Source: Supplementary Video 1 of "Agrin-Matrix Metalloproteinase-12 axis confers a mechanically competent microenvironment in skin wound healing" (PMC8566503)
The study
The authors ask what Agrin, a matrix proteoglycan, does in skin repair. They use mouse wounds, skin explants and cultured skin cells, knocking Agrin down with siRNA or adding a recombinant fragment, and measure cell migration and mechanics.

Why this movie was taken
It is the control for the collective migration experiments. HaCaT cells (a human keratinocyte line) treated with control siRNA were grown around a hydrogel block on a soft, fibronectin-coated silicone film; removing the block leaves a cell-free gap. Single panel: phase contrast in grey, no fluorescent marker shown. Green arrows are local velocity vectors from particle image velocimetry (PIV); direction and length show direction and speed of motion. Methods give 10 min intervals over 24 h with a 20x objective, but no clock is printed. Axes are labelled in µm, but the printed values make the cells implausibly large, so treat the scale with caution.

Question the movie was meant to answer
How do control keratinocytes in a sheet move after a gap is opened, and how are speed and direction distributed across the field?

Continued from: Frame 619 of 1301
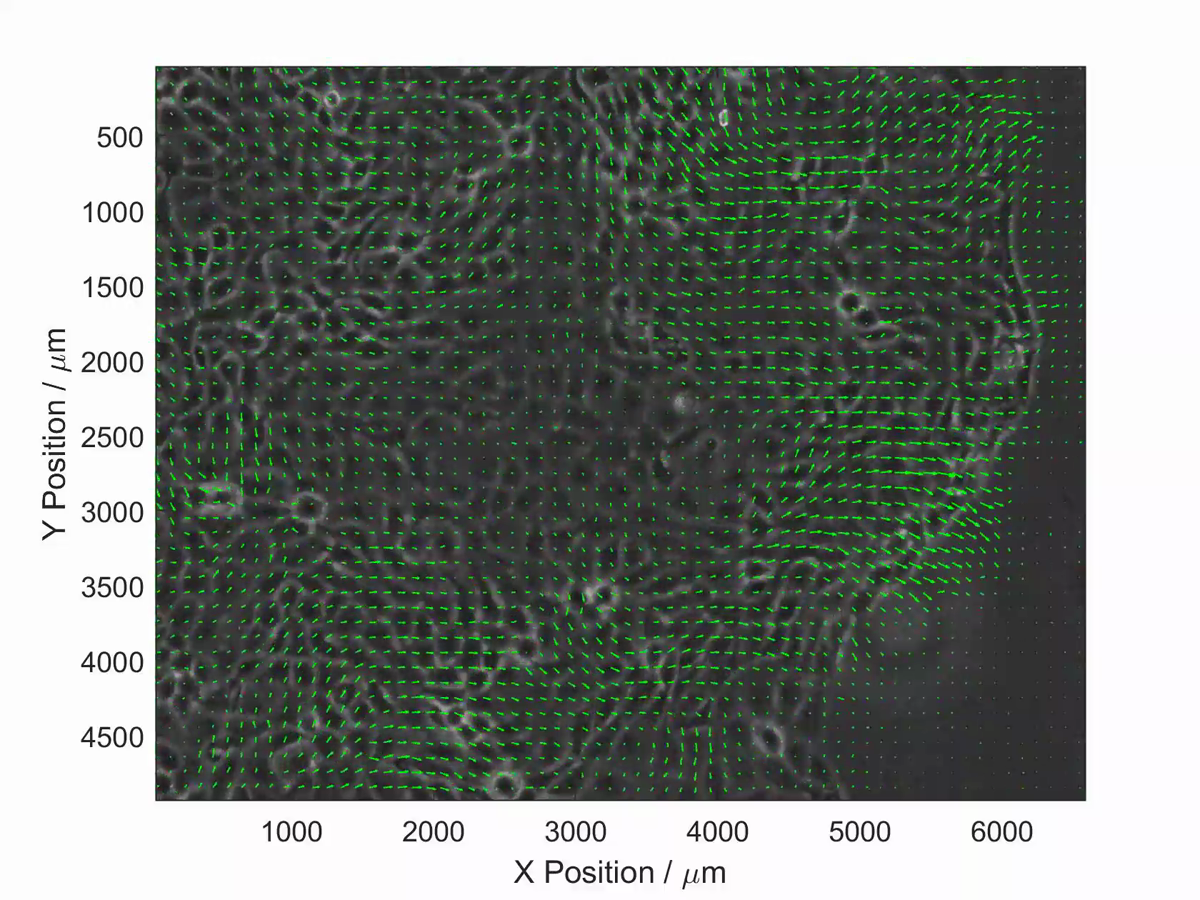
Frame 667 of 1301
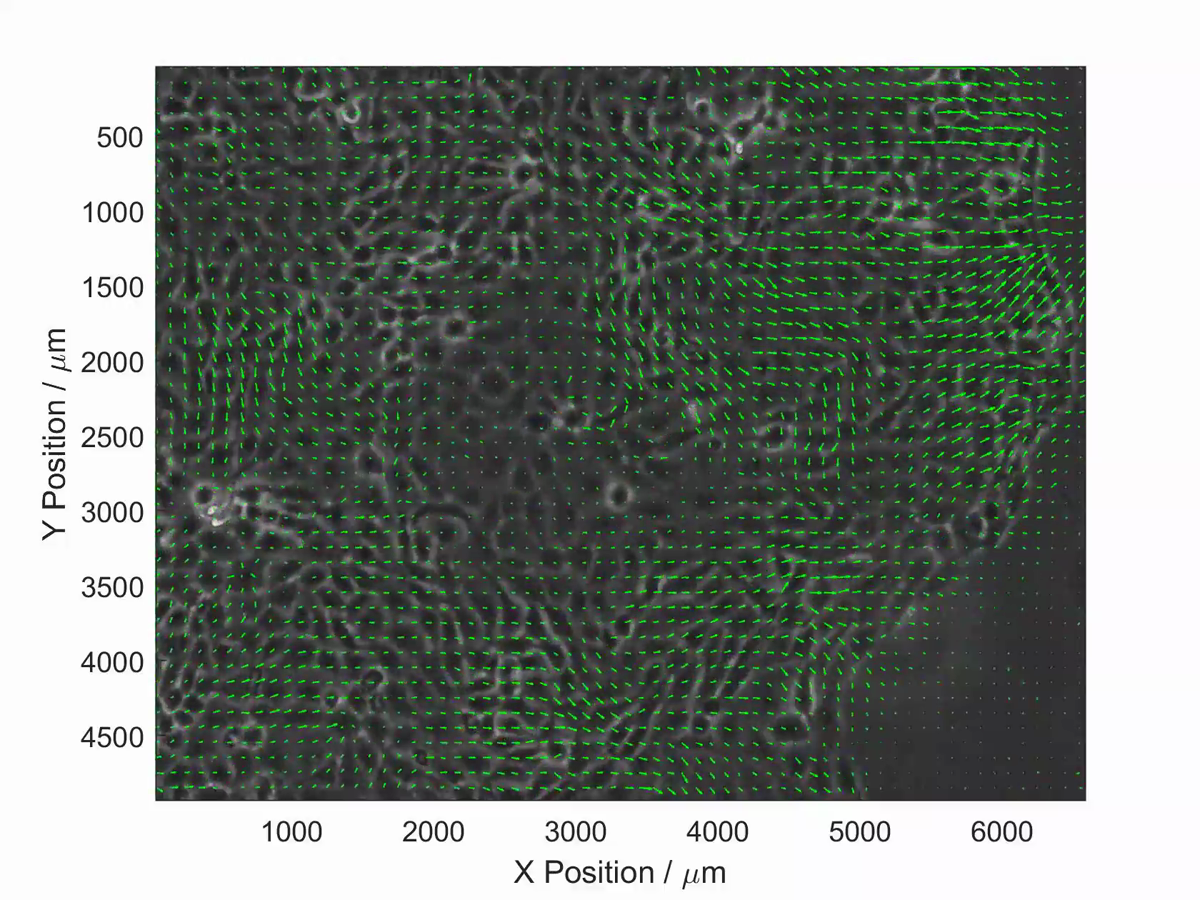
The keratinocytes pass fast motion back up the margin and then inward. The surge leaves the lower flank for the tip, spreads along the upper edge, then extends many cells behind it as the lower flank slows. This order fits edge cells pulling first and recruiting followers through cadherin junctions, though a purely local rhythm could look similar. The lower flank has still gained ground, so the front keeps rounding, while the lowest margin lags.

The refractile body moves more along the wound than toward it, so the upper interior now slides sideways instead of following the tip. The smooth upper rim breaks into compact cell outlines, suggesting that tangential tension eases there.

The rounded pair behind the bulge flattens back into the sheet, consistent with completed division. The deep bright body goes the other way: it turns into an irregular, granular cluster beside elongated cells, so death, perhaps with extrusion, now looks likelier than division.

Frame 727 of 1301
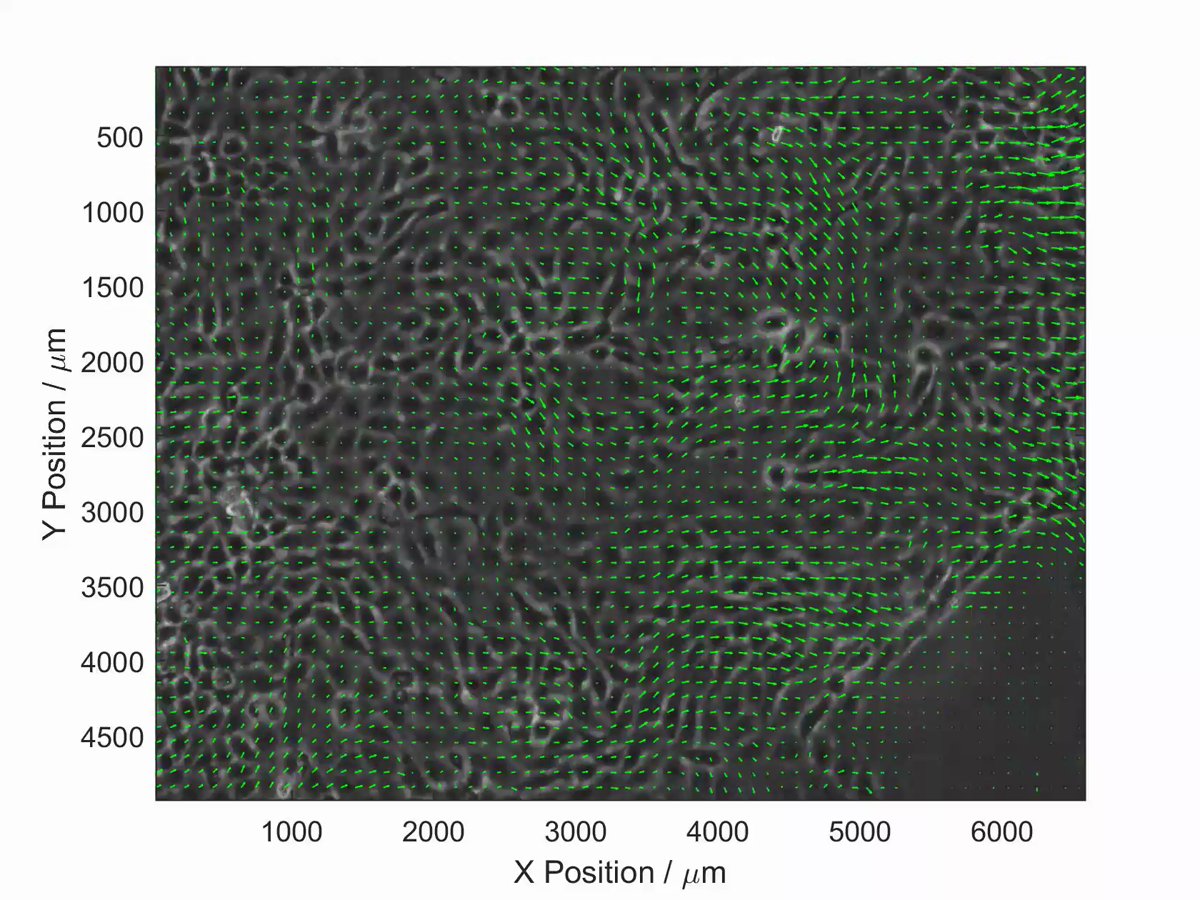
The keratinocytes hand fast motion back to the lower flank while the upper bulge pushes to the limit of the field. After brief bursts at the edge, flow on the lower flank slackens, then returns as a band many cells deep heading into the gap; upper-edge cells surge again separately. Such repeated handovers fit traction recruiting followers through cadherin junctions, but independent local bursts remain possible. The upper interior meanwhile slides obliquely along the wound, and the deep rear slows.

The lower flank gains ground and straightens into an oblique rim of long, narrow cells parallel to the edge, consistent with renewed tangential tension, while the lowest margin barely moves. The bulge's tip can no longer be tracked.

Behind the front, three single rounded cells each become a close pair within an image or two. The two pairs nearer the edge flatten back into the sheet, and the daughters of the third move a cell width apart, so these are almost certainly divisions and the sheet proliferates while it migrates. Deep rear cells look more compact than those near the front, suggesting a density gradient, though focus may contribute.

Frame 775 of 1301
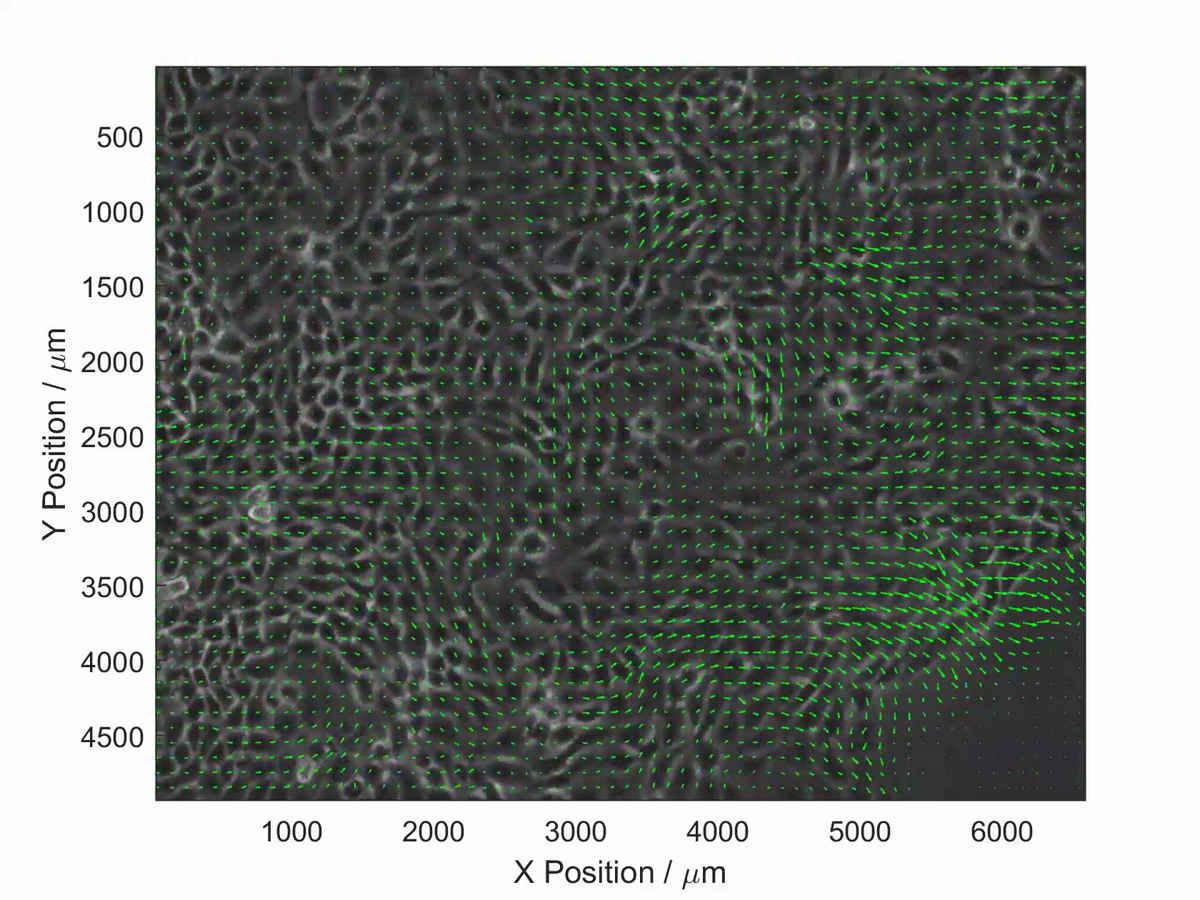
The keratinocytes again pass fast motion from the upper edge down to the lower flank, while the lowest margin stays almost where it was. The upper-edge surge first spreads into a broad forward stream behind the bulge. It then slows as the lower flank accelerates, ending as a compact, fast patch whose flow fans from forward to obliquely along the wound. This order fits junction-transmitted recruitment, although independent local bursts remain possible.

The front outruns its followers: the refractile body and the bright deep cell advance much less than the flank, so the tissue between probably stretches. At the flank, a flat strip now lies beyond the elongated rim cells, perhaps broad lamellipodia or very thin cells.

Deeper cells form brief streams along the wound, one beside an elongated strand, so coordination remains local there. One rounded cell flattens back while others round up behind the bulge, possibly entering mitosis, though no division is resolved.

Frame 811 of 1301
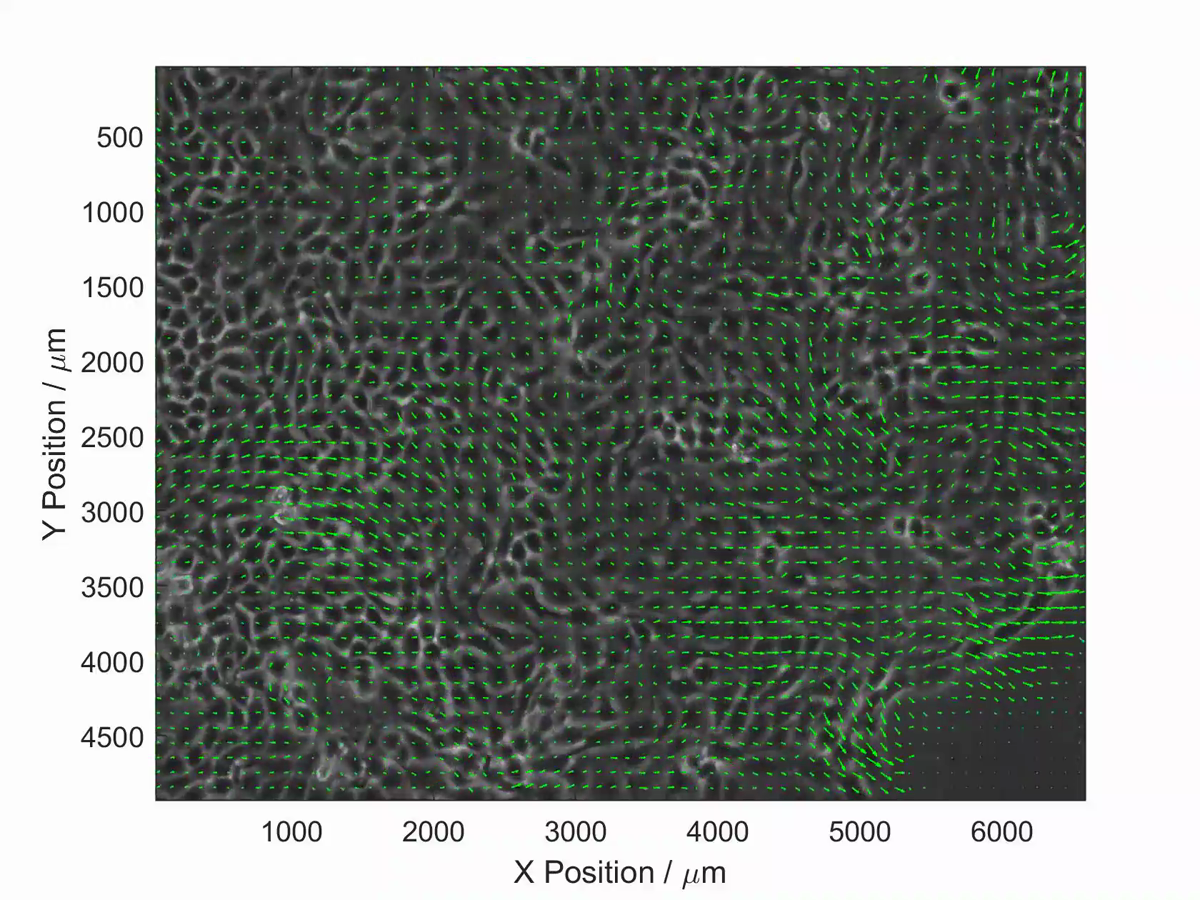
The keratinocytes extend the lower-flank surge inward, then let it subside. Fast flow spreads many cells behind the flank and briefly into the lowest margin, then shrinks to the rim as followers slow. This rise and relaxation fits traction recruiting followers through cadherin junctions. The flank gains ground, but the lowest margin still moves little until a compact oblique burst at the end.

Late on, a band deep in the rear also speeds up toward the gap, carrying the bright deep cell along. Tension arriving after a delay could explain this, but cells between it and the front move more slowly, so a local burst is equally plausible.

Farther forward, the elongated strand streams along the wound, then stops and gives way to compact cells, probably local crowding where flows meet. A rounded cell behind the flank becomes a close pair, suggesting division within the moving sheet.

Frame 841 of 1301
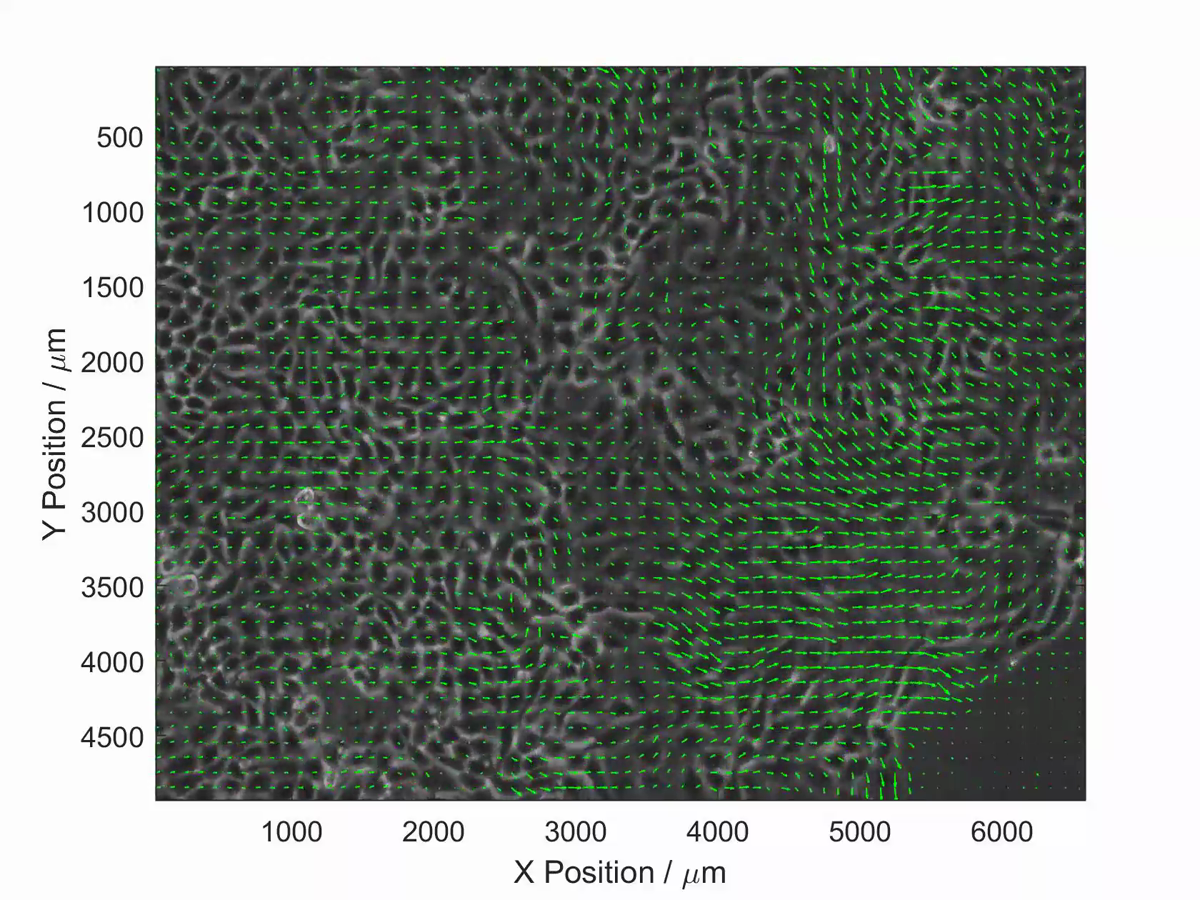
The keratinocytes pass the lower-flank surge back into their followers while the rim nearly stalls. The fast band broadens, mostly in the second half, into a stream many cells deep heading into the gap. Rounded cells within it travel farther than a cluster near the rim, so the rear now seems to catch up, probably relieving earlier stretch. Delayed recruitment through cadherin junctions fits this order, although release of stored tension could too. The lowest margin's oblique burst fades with little ground gained.

The refractile body hardly moves at first, then slides along the wound toward the flank. Upper cells thus appear to feed the stream sideways, drawn by its traction or pushed by their neighbours. Beside them, a flat, slow region widens within an arc of compact cells, probably thinly spread tissue next to a shear zone.

The rear burst eases. Near the upper front, a rounded cell becomes a close pair, probably a division.

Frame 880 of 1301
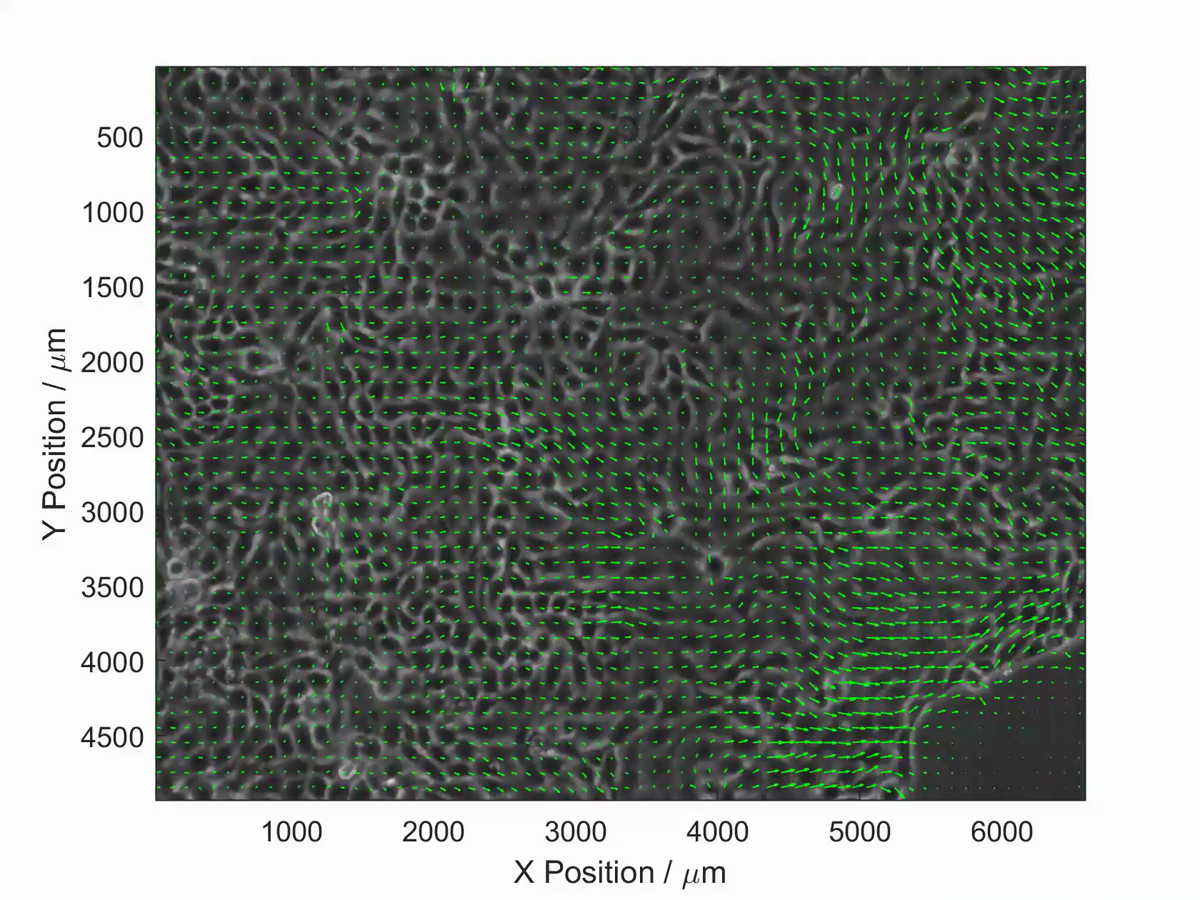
The keratinocytes stop flowing as one deep stream and shift their effort back to the rim. The broad band behind the lower flank breaks up and turns obliquely along the edge, then a compact patch at the flank drives into the gap, and finally the patch turns along the rim while the lowest margin surges. The earlier catch-up was therefore brief; release of stored tension or local bursts now seem as plausible as cadherin-based recruitment.

The outer boundary gains modestly. Rim cell bodies mostly fill the flat strip beyond the elongated cells, supporting my reading of that strip as lamellipodia or thin cytoplasm. A smooth, concave rim forms where flank and lowest margin meet, probably under tangential tension.

The refractile body keeps sliding along the wound, while the arc beside the flat region disperses. Behind the flank, a rounded cell becomes the stationary centre of radiating outlines, perhaps from local contraction, extrusion or mitotic rounding. Another near the front rounds up and flattens without a resolved division.

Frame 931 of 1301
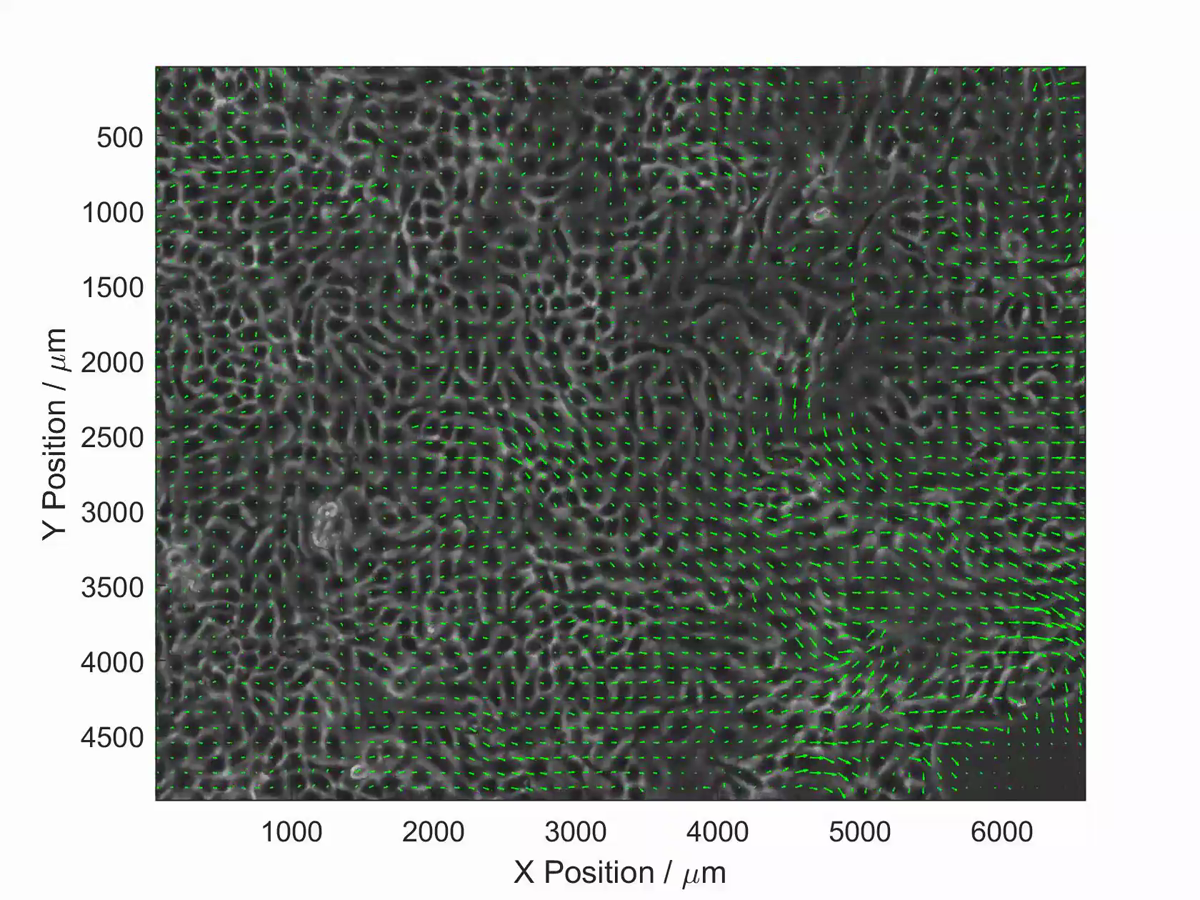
The keratinocytes close in on the last visible gap from two sides, but the drive turns and then fades. A strong stream first runs forward behind the flank and into its concave junction with the lowest margin. Followers then swing obliquely along the wound, the fastest motion shifts to the outer flank, and most of the sheet slows. Both rims gain ground, the lowest margin more gradually, so cells probably keep steering toward whatever free substrate is left.

The narrow cells along the flank rim give way to a compact cluster with short outlines running across the edge, suggesting that tangential tension eases or that converging cells are squeezed together. Behind the lowest margin, cells also become compact where the final vectors disagree, probably crowding between streams.

The refractile body slides along the wound and slightly backward, so the upper sheet does not follow the front. The radiating centre disappears without a resolved division or extrusion, favouring a transient event such as local contraction. The deep rear stays densely packed and slow.

